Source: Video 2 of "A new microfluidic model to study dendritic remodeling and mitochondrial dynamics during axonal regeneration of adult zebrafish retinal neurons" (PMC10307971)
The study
The authors culture retinal neurons from adult zebrafish in two-compartment microfluidic devices, where 450 µm microgrooves link a compartment for cell bodies and dendrites to an axonal compartment. They film axons, dendrite-like neurites and mitochondria live, before and after cutting the axons.

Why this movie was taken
It looks at the axon ends (growth cones) of retinal ganglion cells on day 2 in vitro, before any cut in the dish; in the protocol the optic nerve is crushed in the fish two days before culture. Cells come from Tg(Tru.gap43:GFP) fish, where GFP marks outgrowing neurons, here retinal ganglion cells. Single panel, GFP in grey on black, confocal time-lapse at 30°C. The film covers 7 h; the protocol gives 30 min between frames for outgrowth, but the interval for this movie is not confirmed. Many stored frames are repeats. No clock or scale bar is seen in the frames checked. Microgrooves and axonal compartment are not labelled; grooves probably lie left, the compartment right.

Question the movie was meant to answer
What do axons and their growth cones do over several hours in culture, in shape and position?

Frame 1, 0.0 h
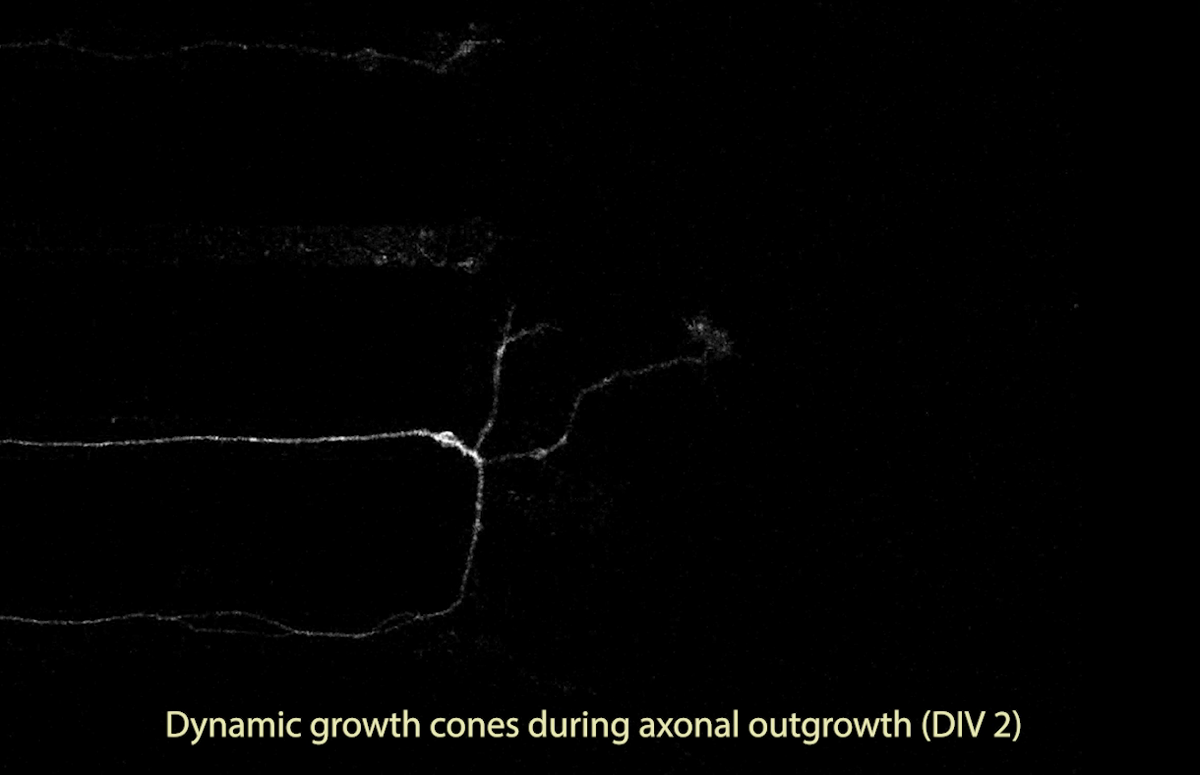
These are axons of adult zebrafish retinal ganglion cells regrowing in culture, after an optic nerve crush in the fish had already primed them to grow. The gap43 promoter, active in outgrowing neurons, drives the GFP. The cell bodies lie out of view, so we see only distal axons, probably leaving the microgrooves for the open axonal compartment. From other work, a growth cone steers and pulls at the tip: actin protrudes filopodia and lamellipodia, adhesions to the substrate give traction, and microtubules advance behind to consolidate new shaft. The movie asks how steadily these tips advance, and how often they pause, retract or reshape.

At this moment the axons are at different stages. Near the groove mouth the brightest axon passes through a swelling, possibly a local store of cytoplasm and organelles, to a junction of several processes. One ends in a broad, ragged growth cone, well spread on the substrate; another forks into two thin tips. A third process curves back into the neighbouring groove, so it may be a branch or a separate axon that met this one; inside that groove it splits into two strands that rejoin. The uppermost axon has a small, irregular tip at its groove's exit. Diffuse GFP fills another groove from wall to wall over several growth-cone lengths, which is large for one growth cone, so its identity is open; a ring-shaped swelling at the end of a thin fibre sits at that groove's exit. A single frame cannot show which tips are advancing.

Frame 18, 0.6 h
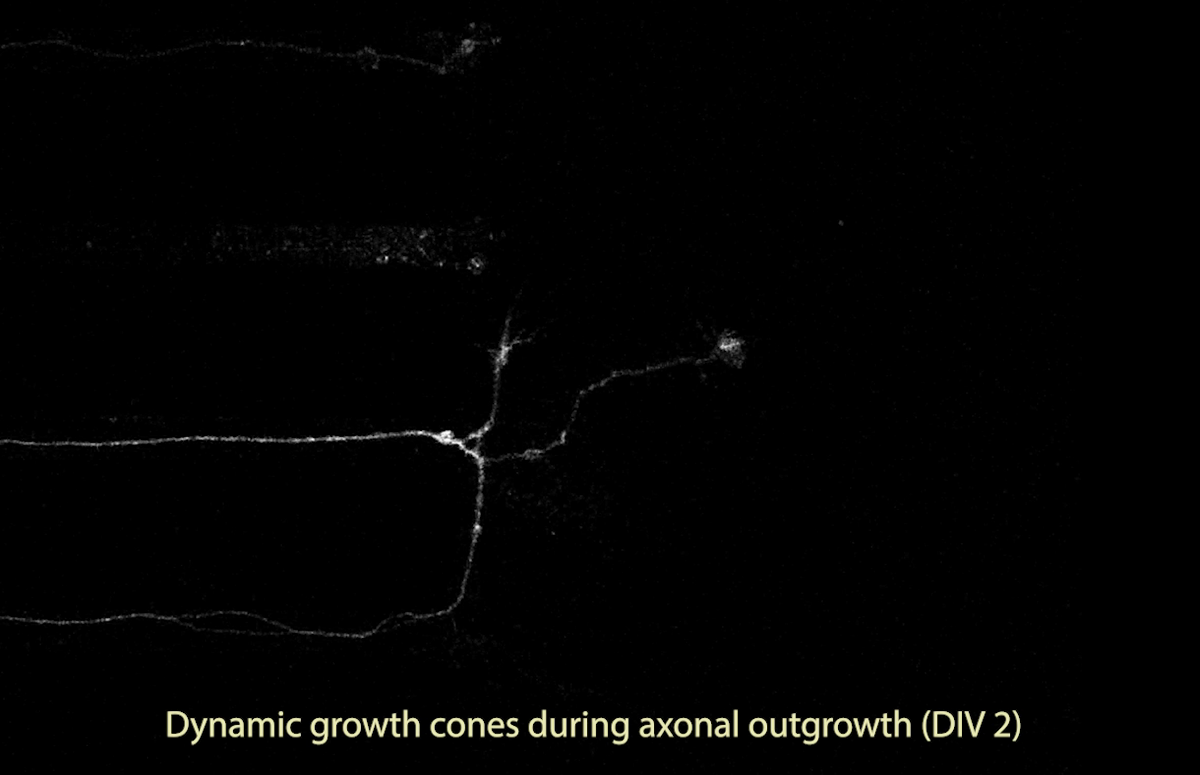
The two leading tips remodel more than they advance. The far growth cone, ragged and spread before, has gathered into a compact, brighter fan with a few fine filopodia trailing behind it, and sits only slightly farther out, by less than its own width. If the GFP fills the cytoplasm, the brightening probably means a thicker cone: its edges have partly withdrawn while cytoplasm collected at the centre, perhaps as microtubules and organelles moved in.

The forked tip now looks like a growth cone. Several filopodia radiate from a bright knot at the fork, the side prong has thinned, and a faint filament reaches farther ahead, so actin-based probing seems to be replacing two stable-looking prongs.

At this process's base, a small triangular gap has opened, with one strand joining the shaft nearer the swelling. Tension may be unzipping bundled axons or shifting a branch point; the first would mean several axons share this groove. The uppermost axon barely changed, so tips behave independently.

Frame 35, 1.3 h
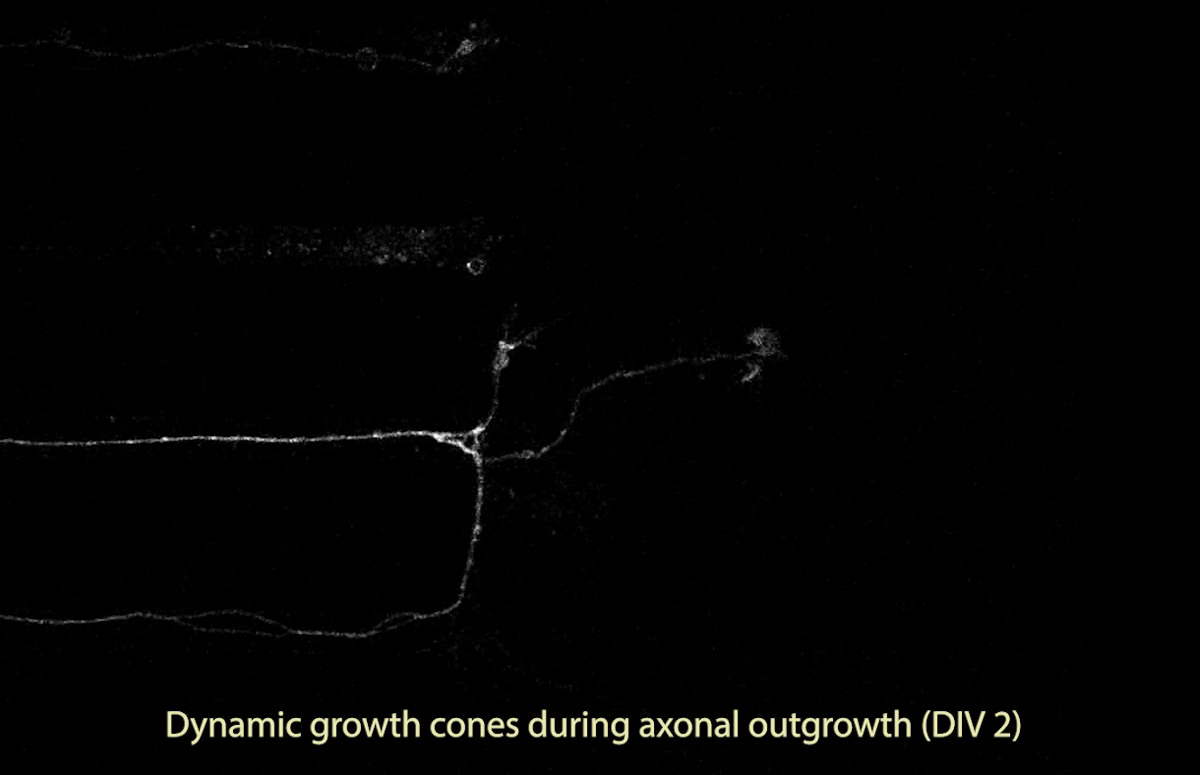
The far growth cone is now advancing and splitting its leading edge. It has moved outward by about its own width, farther than in the previous interval, and the compact fan has become a dimmer, spread lobe on one side of the shaft and a small crescent on the other, with a thin tip between them. Actin protrusion probably continues on both flanks while microtubules extend the shaft down the middle. The sharp bend behind it has smoothed, which fits a cone pulling on its shaft, or a local adhesion letting go.

The forked tip hardly advances. It has gathered a thicker knot, lost much of its faint forward filament and swung some filopodia toward the open compartment, so it is still sampling directions.

At the groove mouth, the swelling has flattened and the triangular gap has opened farther back, with a straight strand now feeding the forked process. This favours unzipping of bundled axons, though a sliding branch point remains possible. The uppermost axon still stalls.

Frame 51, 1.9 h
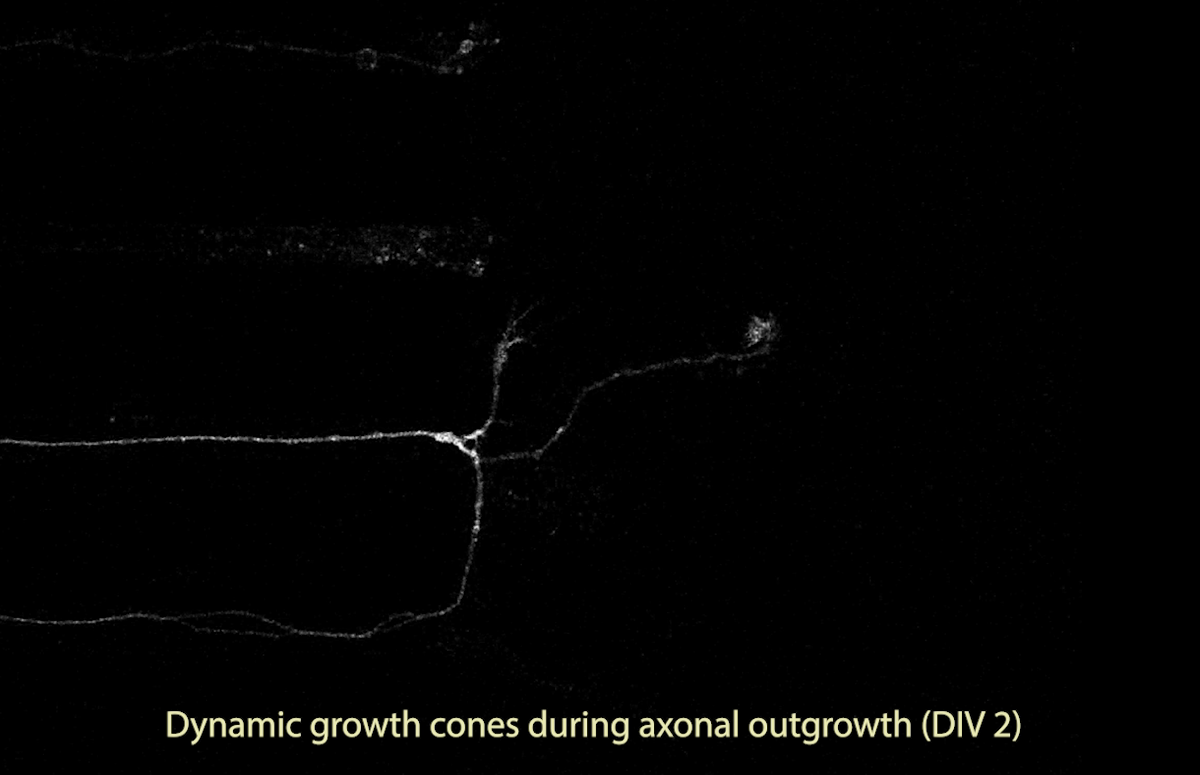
The far growth cone has stopped advancing and is resolving its split. The crescent on one flank has almost vanished, the thin tip between the lobes has drawn back slightly, and the surviving lobe is brighter and more compact, with the shaft's end curving toward it. One flank probably lost its actin protrusion and adhesion while the other kept both, a common prelude to turning, although no change of course has followed yet. Nearer the groove, this axon now runs straight from a sharp kink, as if under tension and held by an adhesion there.

The forked tip does the reverse: its knot has loosened into a longer, dimmer swelling, and fine filopodia again reach ahead, with little net advance.

At the groove mouth, the triangular gap has shrunk from its rear and the swelling has thickened again. My earlier reading of progressive unzipping was too simple: the strands seem to separate and rejoin, probably as adhesion between them competes with pull from the tips. The uppermost axon still stalls.

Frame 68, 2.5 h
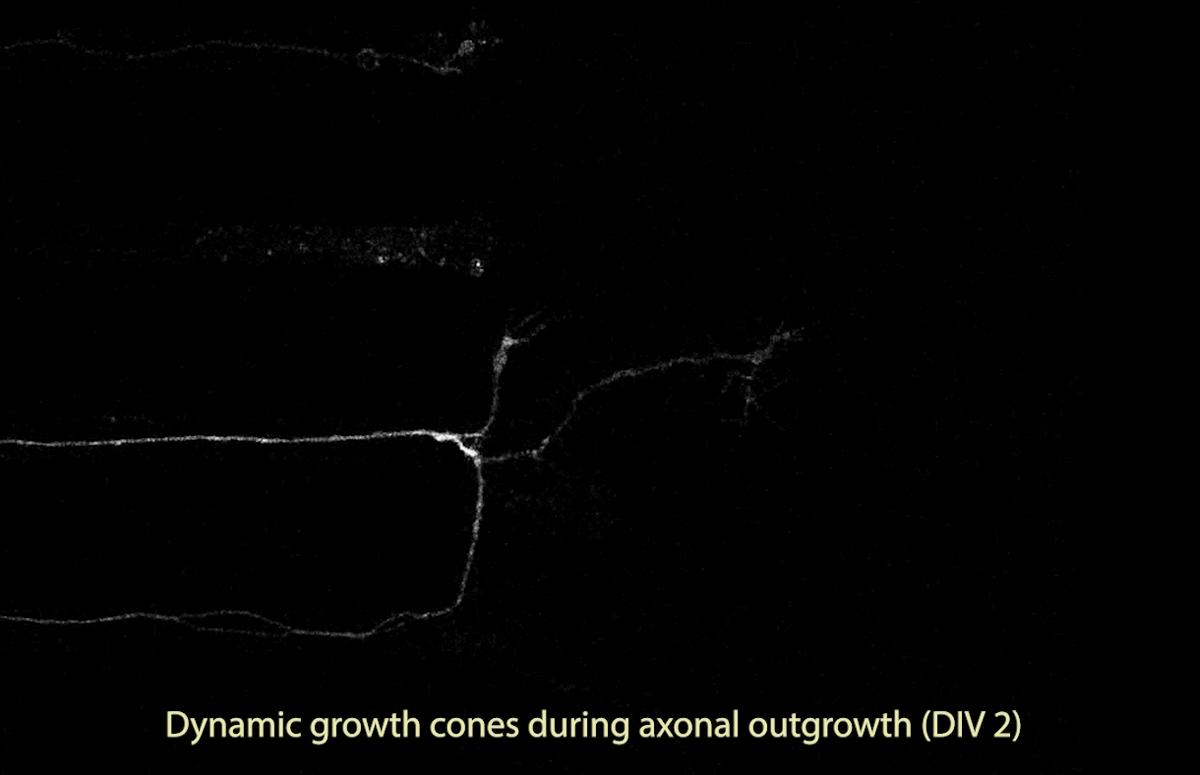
The far growth cone has branched rather than turned: it has replaced its compact lobe with two arms that diverge from the shaft's end. One continues outward, ending in short filopodia slightly beyond the previous limit; the other spreads thin, branched filopodia over the opposite flank, which had almost emptied by 1.9 h. That corrects my reading that the cone was settling on one side. Actin protrusion has probably restarted there, and the lobe's cytoplasm has spread into thinner processes, explaining the dimmer GFP. Whether either arm becomes a lasting branch depends on microtubules entering it, which this label cannot show.

The kink nearer the groove has stayed in place, supporting an adhesion there that bears the cone's pull.

The forked tip has regathered its knot and leans its filopodia toward the open compartment, without advancing. At its base the triangular gap has reopened with a straight upper strand, again fitting reversible separation of strands. The uppermost axon still stalls.

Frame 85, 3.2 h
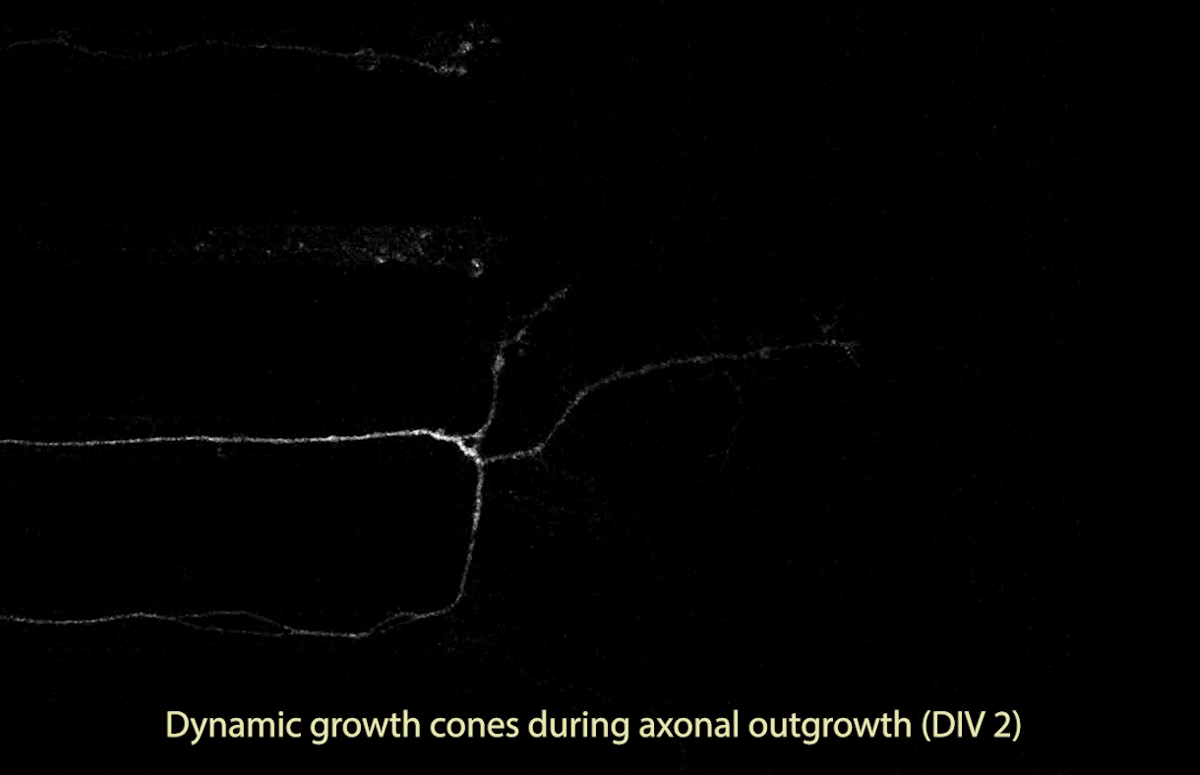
Both leading tips are now advancing, and the far axon has committed to one of its two arms. Its outward arm has become a thin, nearly straight shaft ending in a small growth cone with short filopodia, well beyond the previous limit. A small swelling remains near the old branch point, probably cytoplasm left where the cone had paused. The other arm has thinned to a faint filament that reaches farther sideways but no longer visibly joins the shaft. Microtubules and cytoplasm have probably favoured the outward arm, leaving the other as a starved branch or retraction fibre. So the branching at 2.5 h looks more like a choice between two directions than the making of two lasting branches.

The forked tip makes its first clear advance: a thicker process now extends along the path its filopodia had been probing, while its knot has slimmed, as if stored cytoplasm had moved forward. Short side spikes persist behind.

The triangular gap persists, and the uppermost tip reshapes slightly without advancing.

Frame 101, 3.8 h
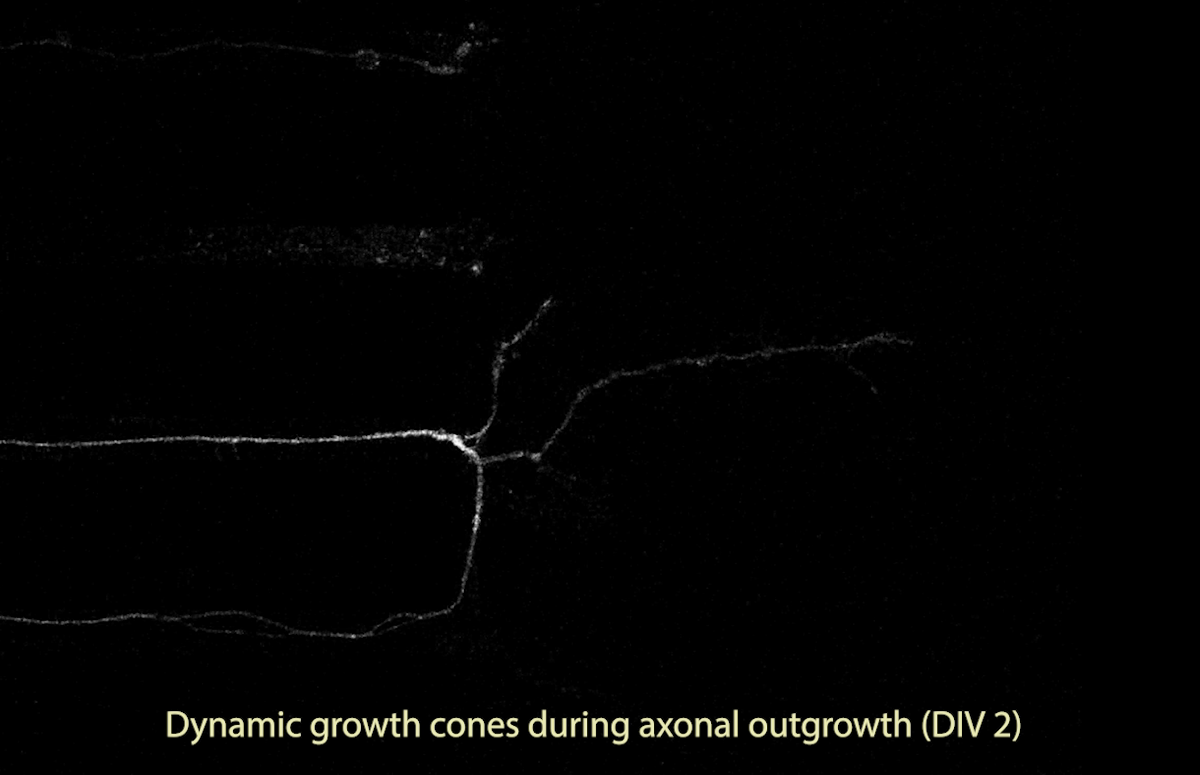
The far axon keeps extending along the arm it chose, while the forked process gives back part of its advance. The far tip has moved outward again and become slender, with only a small split near its end. From about where its cone sat at 3.2 h, a thin side process now slants away, probably a filopodium left behind and lengthened as the cone moved on. The earlier rejected arm is no longer visible, supporting its loss as a starved branch or retraction fibre.

The forked tip has drawn back slightly, but its distal process is smoother and has lost most of its side spikes. Actin protrusion has probably quietened while the shaft stays in place, so this is a small retraction rather than collapse.

The kink nearer the groove has brightened into a small knob and sharpened, from a turn of about 30° to about 44°, moving away from the line a taut shaft would take. The adhesion there is therefore probably holding while tension in the shaft eases, and a faint filopodium spreads from it. The triangular gap has narrowed again, fitting reversible strand contact. The uppermost axon still stalls.

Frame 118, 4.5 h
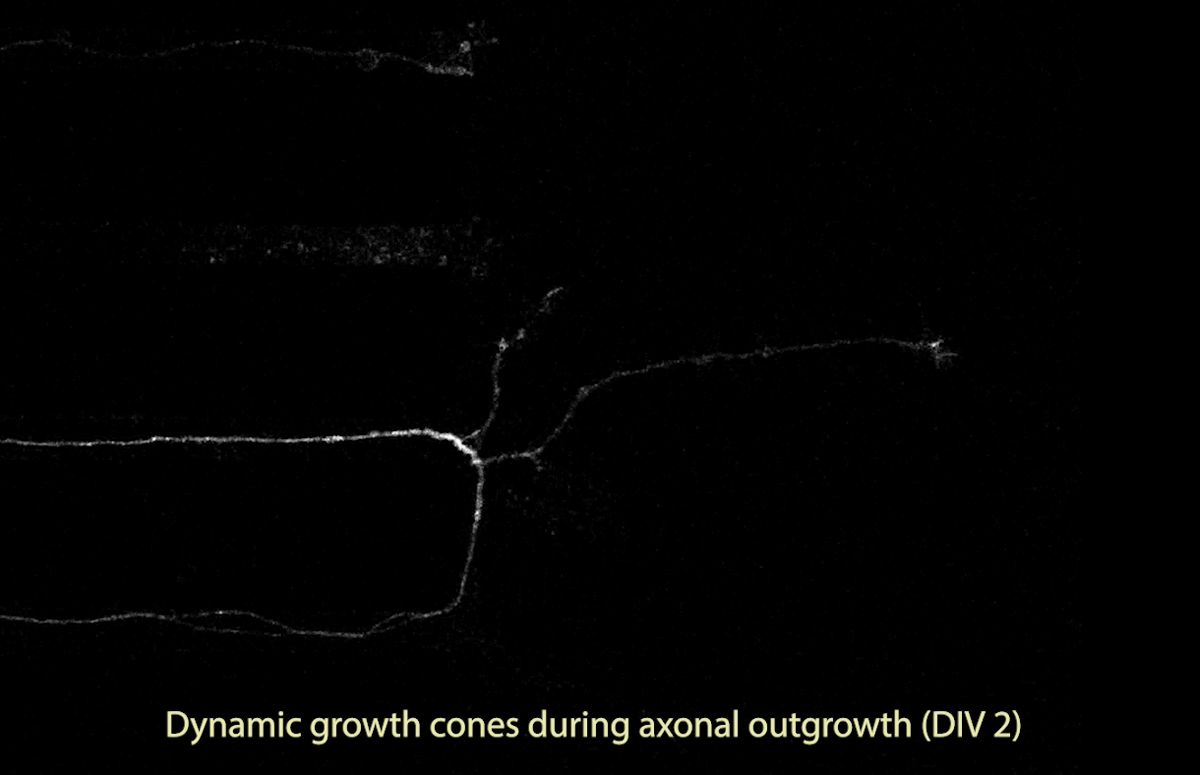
The far axon keeps advancing and rebuilds a distinct growth cone at its tip. The slender end seen at 3.8 h now lies farther out, by a little more than the new cone's width, and ends in a bright knot with short filopodia radiating from it. Cytoplasm has probably gathered there as actin protrusion restarted around the tip, so the axon is alternating between a streamlined form and a probing one while still moving outward. The slanting side process has disappeared and the shaft behind is smoother, which fits a transient filopodium being withdrawn, with the new shaft consolidating.

The kink nearer the groove has lost its bright knob and eased to its earlier angle, but still bends the axon, so the adhesion there probably persists.

The forked process has edged outward again, but its distal part is fainter and patchier beyond a brighter knot, suggesting a thin, weakly filled extension. The uppermost cone has thickened along one wall of its groove and now reaches the corner of the exit, its first clear gain. In the groove with diffuse GFP, the ring-shaped swelling at the exit has lost about half its signal since 3.8 h, so that fibre's end is probably withdrawing or breaking down.

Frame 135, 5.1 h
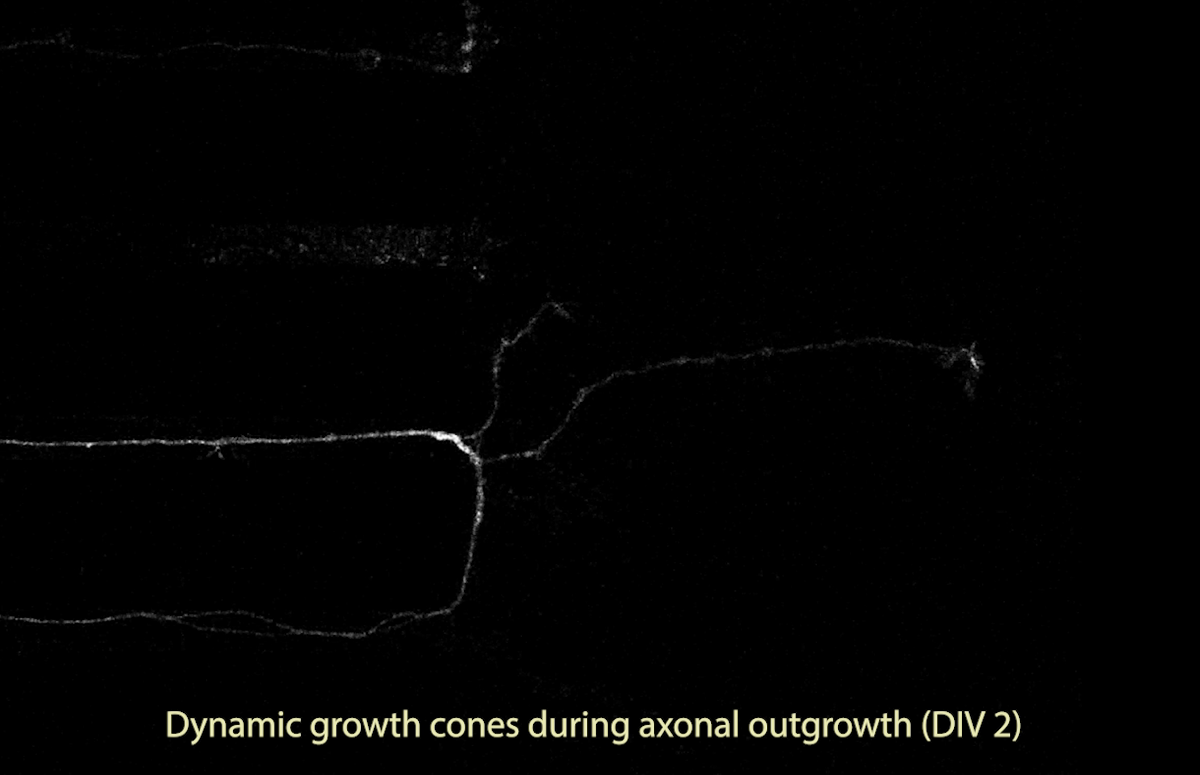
The far axon keeps advancing while its growth cone broadens, so here extension and spreading go together. The tip has moved outward by a smaller step than in the last interval, and its compact knot has become a bright bar lying across the axon's path, with a ragged lobe and a fainter veil on one flank. Actin protrusion is probably stronger on that side, but as at 1.9 h such asymmetry need not mean a turn.

The forked process has lost its knot and become a continuous thread, probably as the stored cytoplasm spread into the thin extension. Its end carries a small fork that droops toward the open compartment, with no clear gain in length.

The uppermost axon is no longer stalled: from the corner it has sent a process sideways along the groove exit to the edge of the field, perhaps following the wall.

Inside the groove, a small tuft of filopodia stands out on the bright shaft, at the spot where a faint filopodium has shown since 3.2 h. That history fits a local collateral sprout better than a second axon's growth cone passing along the bundle. The shaft behind the sprout has shifted sideways and lost its bow, as if slack there were being taken up.

